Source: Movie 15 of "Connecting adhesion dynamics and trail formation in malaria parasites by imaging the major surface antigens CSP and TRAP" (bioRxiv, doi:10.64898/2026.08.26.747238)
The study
The authors use orbital ring TIRF microscopy, which excites only fluorophores close to the glass, to follow surface proteins of Plasmodium berghei sporozoites isolated from mosquito salivary glands while they glide on a glass-bottom dish. TRAP is a membrane-spanning adhesin that links the substrate to the parasite's actin-myosin motor and is cut by a rhomboid protease.

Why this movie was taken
It is the inhibitor-treated case, paired with an untreated sporozoite. The parasite expresses endogenously GFP-tagged TRAP and is in medium with 100 µM TLCK, a serine-protease inhibitor used to block rhomboid cleavage. Single panel: GFP-TRAP signal in magenta over the transmitted-light image in grey. The numbered white boxes (1, 2, 3) stay fixed in the field and mark the places chosen for measuring fluorescence. Frames are 1 s apart, 200 frames; printed clock in min:s. Scale bar 5 µm.

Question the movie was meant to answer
With TLCK present, how does the GFP-TRAP signal at individual places on the substrate change over time, and how does this relate to the speed of the sporozoite?

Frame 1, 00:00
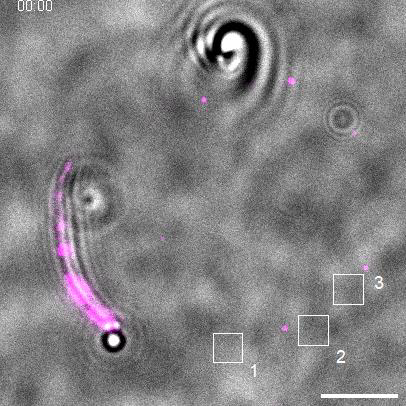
The *Plasmodium* sporozoite is the stage mosquitoes inject into skin, a curved cell whose fast gliding does not depend on changes of cell shape (PMC12884444). From other work, TRAP is secreted from micronemes near the apical end (PMC4948853). Its outer domain grips the substrate, while its cytoplasmic tail couples to actin filaments that myosin, anchored beneath the plasma membrane, drives rearward, so the cell moves forward over its adhesions. A rhomboid protease then cuts TRAP within the membrane, releasing the bond; TLCK reduces that shedding, and cleavage-site mutants glide slowly and haltingly (PMC3406075). The test is whether TRAP still gets left on the substrate, how long it persists there, and whether the parasite slows.

At this moment one sporozoite, about 12 µm long, lies along the glass with GFP-TRAP detected along nearly its whole length. The signal is concentrated in the half nearer boxes 1–3 and thin toward the other end. Because TIRF reports closeness as well as amount, this half may hold more TRAP, at the surface or still in micronemes, press more tightly, or both. It is probably the front, but a single frame cannot show polarity or motion. The boxes hold no TRAP signal, giving a baseline before contact, but older puncta already sit just outside boxes 2 and 3 and elsewhere; they could be TRAP shed earlier.

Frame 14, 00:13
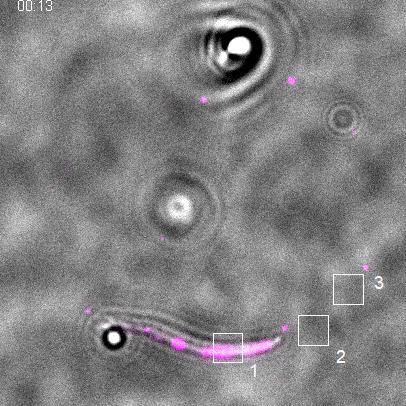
The sporozoite is gliding despite TLCK, led by its TRAP-rich end, which confirms the suspected front. It advances about 11 µm in 13 s in two bursts: it starts slowly, surges to about 2 µm/s by 4 s, nearly pauses at 6–7 s (about 0.5 µm/s), surges again past 1 µm/s at 8–9 s, then slows until the tip barely moves in the last two seconds. This stop-and-go motion suggests that the motor's pull alternates with adhesions that hold.

TRAP contacts change as it moves. At 6 s the front tip and rear half carry signal while the middle is nearly dark, probably because it has lifted from the glass. By 9 s, in the second burst, a broad TRAP contact fills the front of the cell and covers box 1, so the signal there comes from TRAP under the cell, not yet a trail.

As the front slows, the trailing end stays near one TRAP spot, fixed on the glass since about 9 s, and the body bends into a shallow S, perhaps because that rear adhesion resists release. No obvious TRAP remains where the cell began.

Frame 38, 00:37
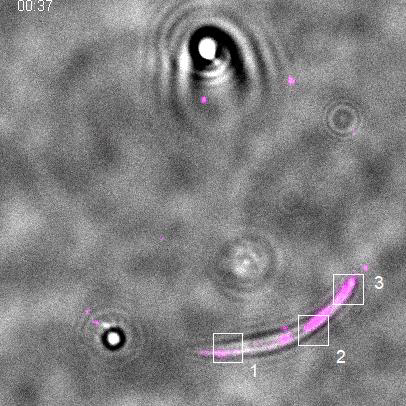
The sporozoite stays nearly stalled for about 15 s, then breaks loose at the rear and surges. From 00:13 to 00:25 its tip creeps well under 1 µm while the tail stays put and the body keeps its S-bend. The front begins to creep faster at about 00:26, the tail lets go at 00:29–00:30 and has slid forward by 00:33, the bend opens into a smooth arc, and the tip covers about 3.5 µm in the last 4 s. This supports the idea that a rear attachment was holding back a front that still pulled; slow TRAP cleavage could prolong such a hold, but snagging on the particle beside the tail could too.

The larger TRAP patch behind the front creeps forward with the cell, so it was a moving contact, not the anchor. Two small TRAP puncta at the old tail site, one fixed since about 00:09 and one since 00:17, remain after departure, suggesting that TLCK does not abolish deposition.

TRAP contact now reaches boxes 2 and 3, while box 1 lies under the dimmer rear. All three still report TRAP under the cell, not trail.

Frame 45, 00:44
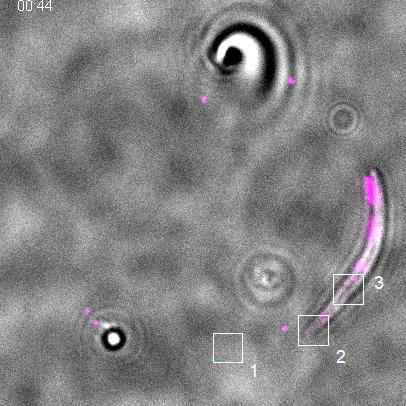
The sporozoite now glides freely, so TLCK at this point has not locked its adhesions. Its tip advances about 7 µm in 7 s, fastest at first (roughly 1.5 µm/s) and easing to under 1 µm/s, while the tail barely moves in the last second. Rear release that largely keeps pace with the front fits the idea that freeing the earlier rear attachment allowed the surge.

The strongest TRAP signal stays close behind the tip as the cell advances. Molecules gripping the glass should stay put as the cell passes, so this signal probably marks a zone of close contact where TRAP is exchanged, TRAP that is not firmly bound, or TRAP still stored in micronemes lying within the TIRF layer.

The tail clears box 1 by about 00:40, during this fast glide, and leaves only a faint trace of TRAP there, barely detectable by 00:44. One brighter spot beside the path between boxes 1 and 2, present since the start, persists, as do the two at the old tail site. Box 3 has dimmed though the rear still covers it, so TRAP or close contact declines before departure.

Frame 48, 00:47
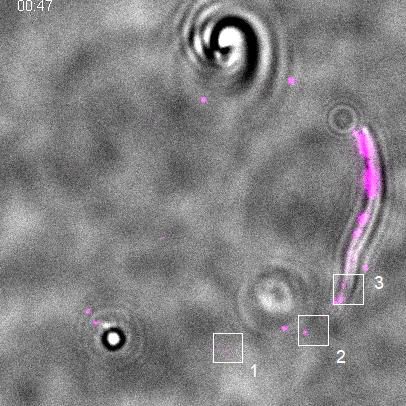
The sporozoite goes through a second, much shorter hold-and-release. Its tip slows to about 0.4 µm/s by 00:45 while the tail stays in box 2. The tail then pulls free and the tip speeds up to nearly 1 and then nearly 2 µm/s, so TLCK still permits fast detachment here. The rear does not follow the front's arc but swings toward its inner side, giving the body a shallow S. This suggests that the rear is only loosely held once the tail lets go, while the front keeps traction.

One small new TRAP deposit is uncovered in box 2, where the tail had been held since 00:45, and stays put. A failed adhesion is a plausible source, either cleaved TRAP or torn-off membrane. The spot just outside box 3 is older: it was there before contact, was covered by the passing body, and shows again, unmoved, as the rear swings aside. The front TRAP patches brighten yet travel with the cell, again behaving as a moving contact zone. Box 2 now reports trail, while box 3 still lies under the tail.

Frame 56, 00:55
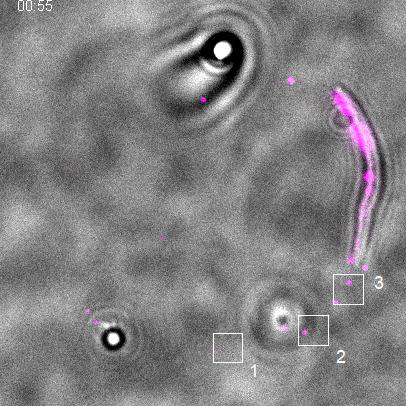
The sporozoite keeps gliding in TLCK but slows after its surge, and its tail leaves TRAP on the glass in discrete puncta as it goes. The tip drops from nearly 2 µm/s to about 0.3 µm/s by 00:50–00:52, then recovers to about 0.5 µm/s, covering roughly 3 µm in all. The slowdown coincides with the front passing a small particle, so an obstacle may contribute alongside TRAP that resists release. The tail keeps moving and the S-bend eases, so no prolonged rear anchor forms.

As the tail withdraws from box 3, it leaves one punctum near the box's corner, fixed from 00:47, and a brighter one inside, fixed from 00:51, each where the tail had just been. A third spot lies at the tail itself and is still part of the cell's signal, so it cannot yet be counted as a deposit. Release at the rear looks episodic, though whether these puncta are cleaved TRAP or membrane fragments remains open. Box 3 now reports trail. The deposit in box 2 persists, while box 1's trace has faded to a barely detectable speck. The larger TRAP patches still travel with the cell.

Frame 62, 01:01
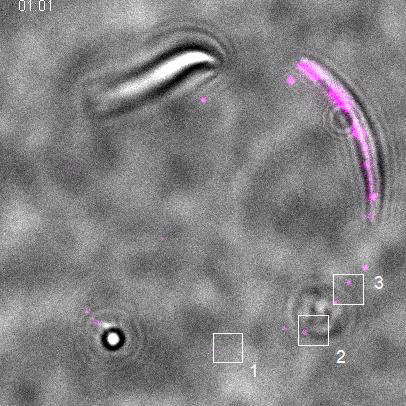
The sporozoite settles into its steadiest glide since the surge: tip and tail each advance about 3 µm in 6 s, near 0.5 µm/s, with no long rear hold. The shallow S relaxes into a smooth arc, probably because the rear now releases as fast as the front pulls. With TLCK present, adhesion turnover is therefore sufficient for this pace, though the inhibitor's effect cannot be judged from this cell alone.

The main TRAP patches again keep their distance behind the tip. No new punctum appears along the path the tail vacates, so rear release does not always leave visible TRAP. The deposits in boxes 2 and 3 stay put, as does the older spot just beyond box 3. Deposition looks sporadic, and the deposited TRAP outlasts contact.

A second, out-of-focus sporozoite changes posture rapidly and shows no clear TRAP signal, as expected for a body above the TIRF layer.

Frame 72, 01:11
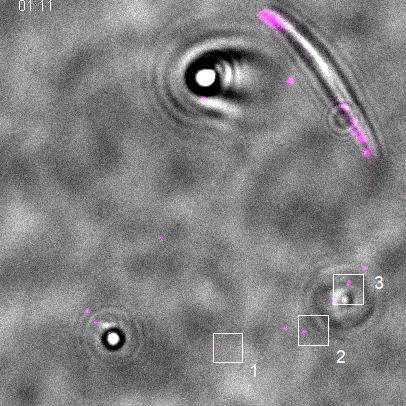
The sporozoite loses front and middle traction while its rear keeps hold, an adhesion failure rather than a new anchor. It first glides at about 0.4 µm/s, with tip and tail advancing together. By 01:08 TRAP has faded beneath the middle, leaving contacts at the tip and rear. In the next second the front swings outward by about 1.5 µm, reaching nearly 2 µm by 01:10, and the curved body straightens, while tip signal weakens. The middle has probably lifted out of the TIRF layer, with the rear TRAP contact acting as a pivot. Stored bending stress could drive the swing, though a push or flow from the second sporozoite, curling close by, is possible.

By 01:11 the tip has a strong TRAP contact again, suggesting rapid re-adhesion, and the tail has kept moving. TRAP contact can therefore be lost within seconds in TLCK, but lifting off need not require cleavage. No clear new deposit lies along the vacated path; puncta in boxes 2 and 3 persist, while box 1 holds only a bare trace.

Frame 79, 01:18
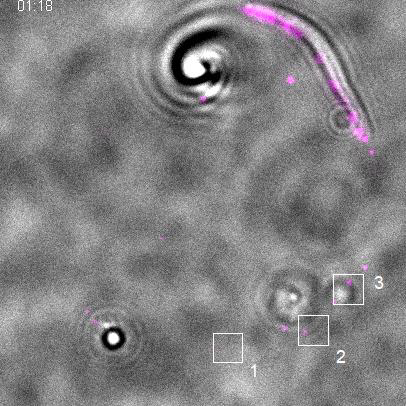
The sporozoite re-establishes traction through the part of its body that had lifted, at the cost of forward speed. Its TRAP-rich tip re-anchors but advances only about 1.3 µm in 7 s, at roughly 0.15 µm/s until 01:16 and about twice that afterwards, below its earlier 0.4–0.5 µm/s. While the tip and rear contacts hold, the nearly straight body first buckles back into a curve and then an S, probably because it regains its natural bend between two attached points. From 01:16 TRAP signal spreads back from the tip, and by 01:18 patches run along most of the body; the tip quickens as it does. That speed suggests TRAP already on the surface returning to the TIRF layer as the cell settles, more than new secretion.

The tail withdraws about 1 µm and leaves a TRAP punctum on the glass, distinct by 01:16. This is a clear deposit during slow movement in TLCK, although cleaved TRAP and torn membrane remain indistinguishable. Puncta in boxes 2 and 3 persist; box 1 holds only a bare trace.

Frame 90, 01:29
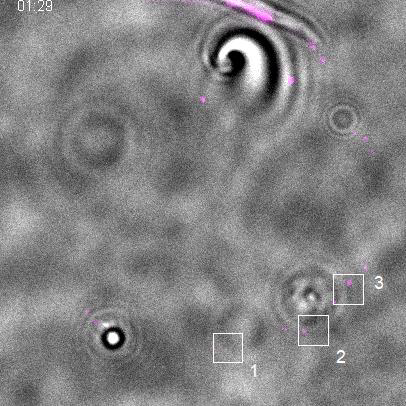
The sporozoite converts its rear hold into steady gliding as the TRAP contact at its tail breaks up. The tip leaves the field by 01:20, so only the tail gives speed: it quickens from about 0.3 µm/s to roughly 0.7 µm/s after 01:22 and stays near there while the S opens into a gentle arc. The strong rear TRAP contact first moves with the tail, then weakens by 01:24. It leaves one new bright punctum beside the earlier deposit, exactly where the tail had been; the fainter spot next to it, by the ring-shaped particle, was on the glass from the start and is only re-exposed. A rear TRAP spot rebuilds and is freed at the tail's 01:27 position, and another lies at the tail end now. Probably a small part of the contact's TRAP stays on the glass, while the rest lifts out of the TIRF layer or redistributes. The dim rear half fits that.

Deposition therefore accompanies rear release, even with TLCK, but remains patchy, and here it occurs while the cell moves at a good pace. The puncta in boxes 2 and 3 persist; box 1 holds only a bare trace.

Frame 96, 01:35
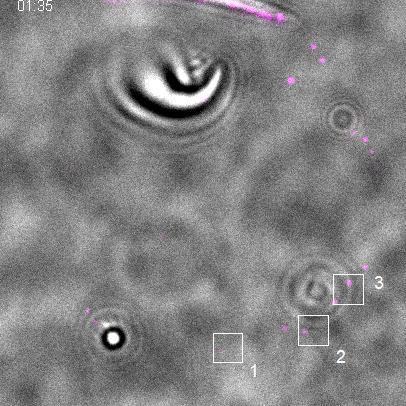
The sporozoite keeps gliding in TLCK and rebuilds TRAP contact at its rear. The tail first swings sideways by about 1 µm, straightening the rear, and the spot that lay at its end at 01:29 stays behind on the glass as a new deposit. The tail then advances at about 0.4 µm/s, somewhat slower than before, and leaves nothing more. By 01:31–01:32 TRAP spots light up along the dim rear, and by 01:35 patches reach a bright spot near the tail that has crept forward with it. The straightened rear has probably settled back into the TIRF layer, so this is carried TRAP, not yet a deposit.

The four recent deposits stay put, and the puncta in boxes 2 and 3 remain. Box 1 holds only a bare trace.

The second sporozoite uncurls and bends again without TRAP signal of its own. It sweeps over an isolated older punctum, which drops out of view only where the bright body image hides the overlay.

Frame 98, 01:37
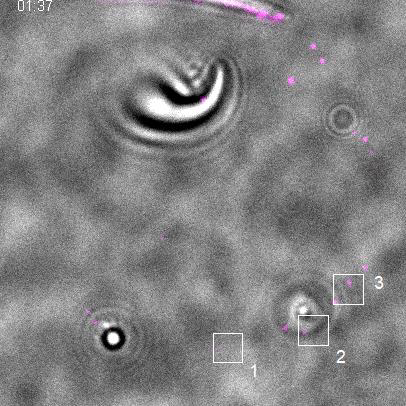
The sporozoite slows at its rear: the main TRAP spot near the tail shifts by only about 0.1 µm in 2 s, against about 0.4 µm/s before, while the tail end draws up toward it. The TRAP patch just ahead creeps slightly farther forward and brightens. This suggests the rear has regained grip on the glass, possibly because uncut TRAP holds on in TLCK, but 2 s is too short to call it an anchor, and the tip is out of view. No new deposit is uncovered.

The small TRAP spot that shows again at the second sporozoite is the older punctum on the glass, coming in and out of view as the bright body shifts over it; it gives no evidence that this cell touches the glass here.

The four recent deposits and those in boxes 2 and 3 persist, though box 2's looks fainter as a floating particle drifts over it. Box 1 holds only a bare trace.

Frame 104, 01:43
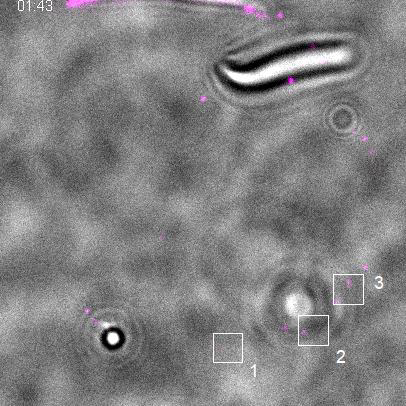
The sporozoite's rear holds for several seconds, then lets go and leaves TRAP behind. The rear TRAP spots barely move from 01:37 to 01:41, so the renewed grip was a short anchor. By 01:43 the tail has withdrawn by roughly 1.5 µm: the outer spot stays on the glass, fainter material marks the path, and a brighter patch moves on with the rear. A bond that held and was then partly shed fits slowed but not abolished cleavage in TLCK, although torn membrane would look the same. A strong TRAP patch appears at the far end of the visible body from 01:42, probably the TRAP-rich tip arcing back into view.

The second sporozoite coils, then straightens and flips over within about 2 s, showing no TRAP of its own; the old punctum beneath it keeps its place on the glass. That body now lies over one recent deposit. Boxes 2 and 3 keep their puncta; box 1 holds only a bare trace.

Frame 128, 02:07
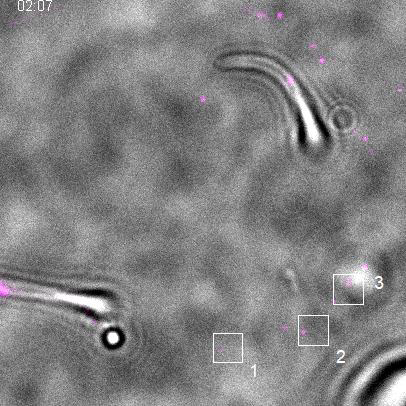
The sporozoite probably completes a gliding circle in TLCK. Its TRAP-bearing body passes out at the field's upper left, the tail last at about 01:54, leaving only faint puncta. By 02:04 a sporozoite re-enters from the left, heading toward the original start, and its tip covers about 7 µm by 02:07, roughly 2–3 µm/s. Its leading end is defocused and lacks TRAP signal, while a strong TRAP patch lies farther back; the front has probably lifted out of the TIRF layer. That it is the same cell is inferred from the path; if so, the lap took about two minutes.

The second sporozoite comes down at 01:44–01:46 and then stays almost still, its body lying across a TRAP spot that has been on the glass since the start. That spot does not brighten when the body covers it, so it is an older deposit, and this cell shows no TRAP contact of its own.

The deposit hidden at 01:43 is visible again. Puncta in boxes 2 and 3 persist over 70 s after contact ended, while box 1 holds only a bare trace: deposited TRAP is long-lived but patchy.

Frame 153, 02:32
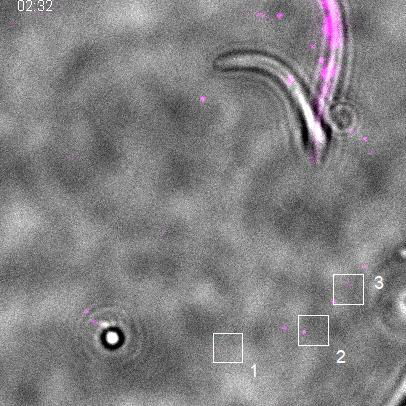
The sporozoite moves in bursts while its front is off the glass, then swaps contact from rear to front and stalls. From 02:07 to 02:20 its leading end is defocused and lacks TRAP signal, with contact confined to the rear half. It runs at about 2 µm/s to 02:10, slows to 0.4–0.9 µm/s at 02:10–02:14, then surges to 1–3 µm/s. A short contact zone suffices for traction, but a lifted front does not by itself make the cell fast.

As the front crosses the stationary sporozoite, rear TRAP weakens. At 02:21 strong TRAP appears at the tip, and by 02:23 the rear has lost its signal and swings sideways, probably lifted. The tip gains only about 1.5 µm from 02:20 to 02:24; grip, or climbing across the other cell, could slow it. From 02:27 the tip moves on while TRAP at the grip site stays put on the glass, so this is a true substrate adhesion. TRAP contact reaches the settling rear by 02:30, and the tail recovers to about 0.5 µm/s or more.

The run leaves no clear new trail. The crossed sporozoite and the old spot beneath it stay put. Box 2's punctum persists, box 3's are faint, box 1 shows a bare trace.

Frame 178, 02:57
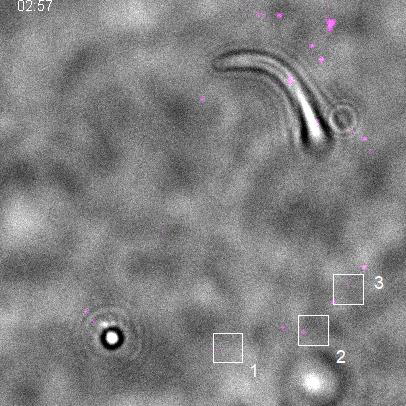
The sporozoite slides past the adhesion its front made at 02:21, slows, and then breaks free, leaving that adhesion as its largest TRAP deposit so far. Its tail clears the crossed cell by 02:36, leaving a small punctum under that cell's end, then slows to about 0.2–0.3 µm/s until 02:44. Throughout, one TRAP contact stays at the same place on the glass while other patches travel forward past it and the tail slides toward it. From 02:44 the tail covers about 5 µm in 4 s and leaves the field by 02:48–02:49; a patch nearly 1 µm across remains at the old grip site.

This was a substrate adhesion held for about 27 s that probably slowed the rear. A faint TRAP thread runs from the patch toward the departing tail for several seconds, which favours membrane drawn out at the rear, though delayed TRAP cleavage may contribute. The patch keeps its signal through 02:57, near two puncta laid at 01:27–01:30.

The crossed sporozoite remains still over its old spot. The punctum in box 2 survives, fainter, about two minutes after contact; box 3's flickers near detection, and box 1 holds only a bare trace.

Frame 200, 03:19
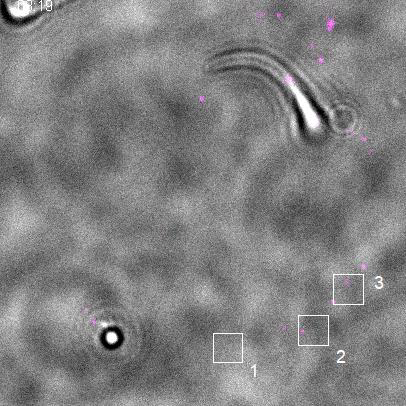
The gliding sporozoite stays out of view, so what remains reports how TRAP behaves once shed: it does not spread, and it dims at some places more than others. The large patch left before 02:49 holds its place, size and most of its signal for 30 s. The puncta in boxes 2 and 3 survive, flickering, about two and a half minutes after contact, but at well under half their early brightness; slow loss and bleaching cannot be told apart. Box 1 holds only a bare trace although the same body crossed it. Under TLCK, deposition thus depends on local adhesion and release, not on contact alone. The largest deposit followed a long hold and a slow phase, but smaller ones formed at several speeds, so the inhibitor's contribution cannot be isolated from one cell.

The crossed sporozoite lies still until 03:15. By 03:19 both its ends have shifted while the TRAP spot beneath it stays fixed, and one end has blurred. The loosely held ends tilt, probably passively; the spot itself was on the glass before this cell arrived, so it is no proof of a tether.

A defocused body without TRAP signal enters at the field edge; it could be a sporozoite's raised end, but its identity is unclear.

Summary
A *Plasmodium* sporozoite glides by gripping the glass with TRAP and pulling on it with its actin-myosin motor. In TLCK it still moved, but in stops and surges. It stalled with its tail held and its body bent (00:11–00:28), broke free and surged near 00:37, and briefly held again at 00:45. From 00:55 to 01:08 it glided at about 0.4–0.5 µm/s. Its front lost contact at 01:09 and re-gripped, and the rear held again at 01:35–01:41. After what was probably a full circle, taking about two minutes, a sporozoite re-entered at 02:04 with its front lifted and moved in bursts. At 02:21 its front gripped one place; the body slid past that adhesion, slowed at 02:37–02:44, then broke free and left a TRAP patch nearly 1 µm across that persisted to 03:19. In the paired untreated movie one cell circled a similar track in about 45 s, also pausing and leaving TRAP. Rhomboid-site TRAP mutants likewise glide slowly and haltingly (PMC3406075).

Several puncta were on the glass from 00:00: beside boxes 2 and 3, by the ring-shaped particle, and under the second sporozoite. They are not deposits made here.

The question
Partly answered. Each box starts without TRAP, gains signal as the cell covers it (box 1 by 00:08, box 2 by 00:32, box 3 by 00:37), dims beneath the rear, and drops to a low, slowly fading level after departure. Box 1, vacated near 00:40 during a fast phase, keeps only a barely detectable trace. Box 2, vacated after a brief hold (00:45–00:47), and box 3, vacated as the tip slowed (00:47–00:55), keep puncta that fade to well under half but remain at 03:19. Slow or held rears thus tend to leave more TRAP; the 02:21–02:49 adhesion agrees. Yet other stretches at about 0.5 µm/s left nothing obvious, and some puncta were left at about 0.7 µm/s. Three places in one cell, and one control cell, cannot establish correlation or TLCK's effect. Cleaved TRAP and torn membrane mostly look alike, though the thread behind the large patch favours drawn-out membrane.

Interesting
1. Most TRAP patches travel with the cell (clearly 00:46–01:08), but the contact made at 02:21 stayed fixed on the glass for about 27 s while the cell slid over it. Travelling patches may be micronemal TRAP or close-contact zones through which TRAP turns over; the fixed one is a true adhesion. Travel and fixity are clear; the cause is uncertain. Single-molecule tracking of surface-labelled TRAP plus a membrane marker would separate the pools.

2. With its front lifted (02:04–02:20) the cell ran at up to 2–3 µm/s, but also slowed to 0.4–0.9 µm/s at 02:10–02:14, so fewer contacts alone do not set speed. It stalled when the tip gripped and the rear lifted, but it was also crossing another cell. In untreated sporozoites, traction force falls as speed rises and is largest at the rear (PMC12884444). Traction-force imaging with TRAP, on cells gliding unobstructed in TLCK, would test this.

3. Losing contact at the middle lets the front swing outward and the body straighten within about 1–2 s (01:08–01:10); the body then buckles back into an S as the tip re-anchors (01:11–01:18). Adhesions may store bending energy in the cell's naturally curved body. This is tentative, because the neighbouring cell could have pushed it. Imaging isolated cells, or detaching the tip with optical tweezers and measuring recoil, would test it.

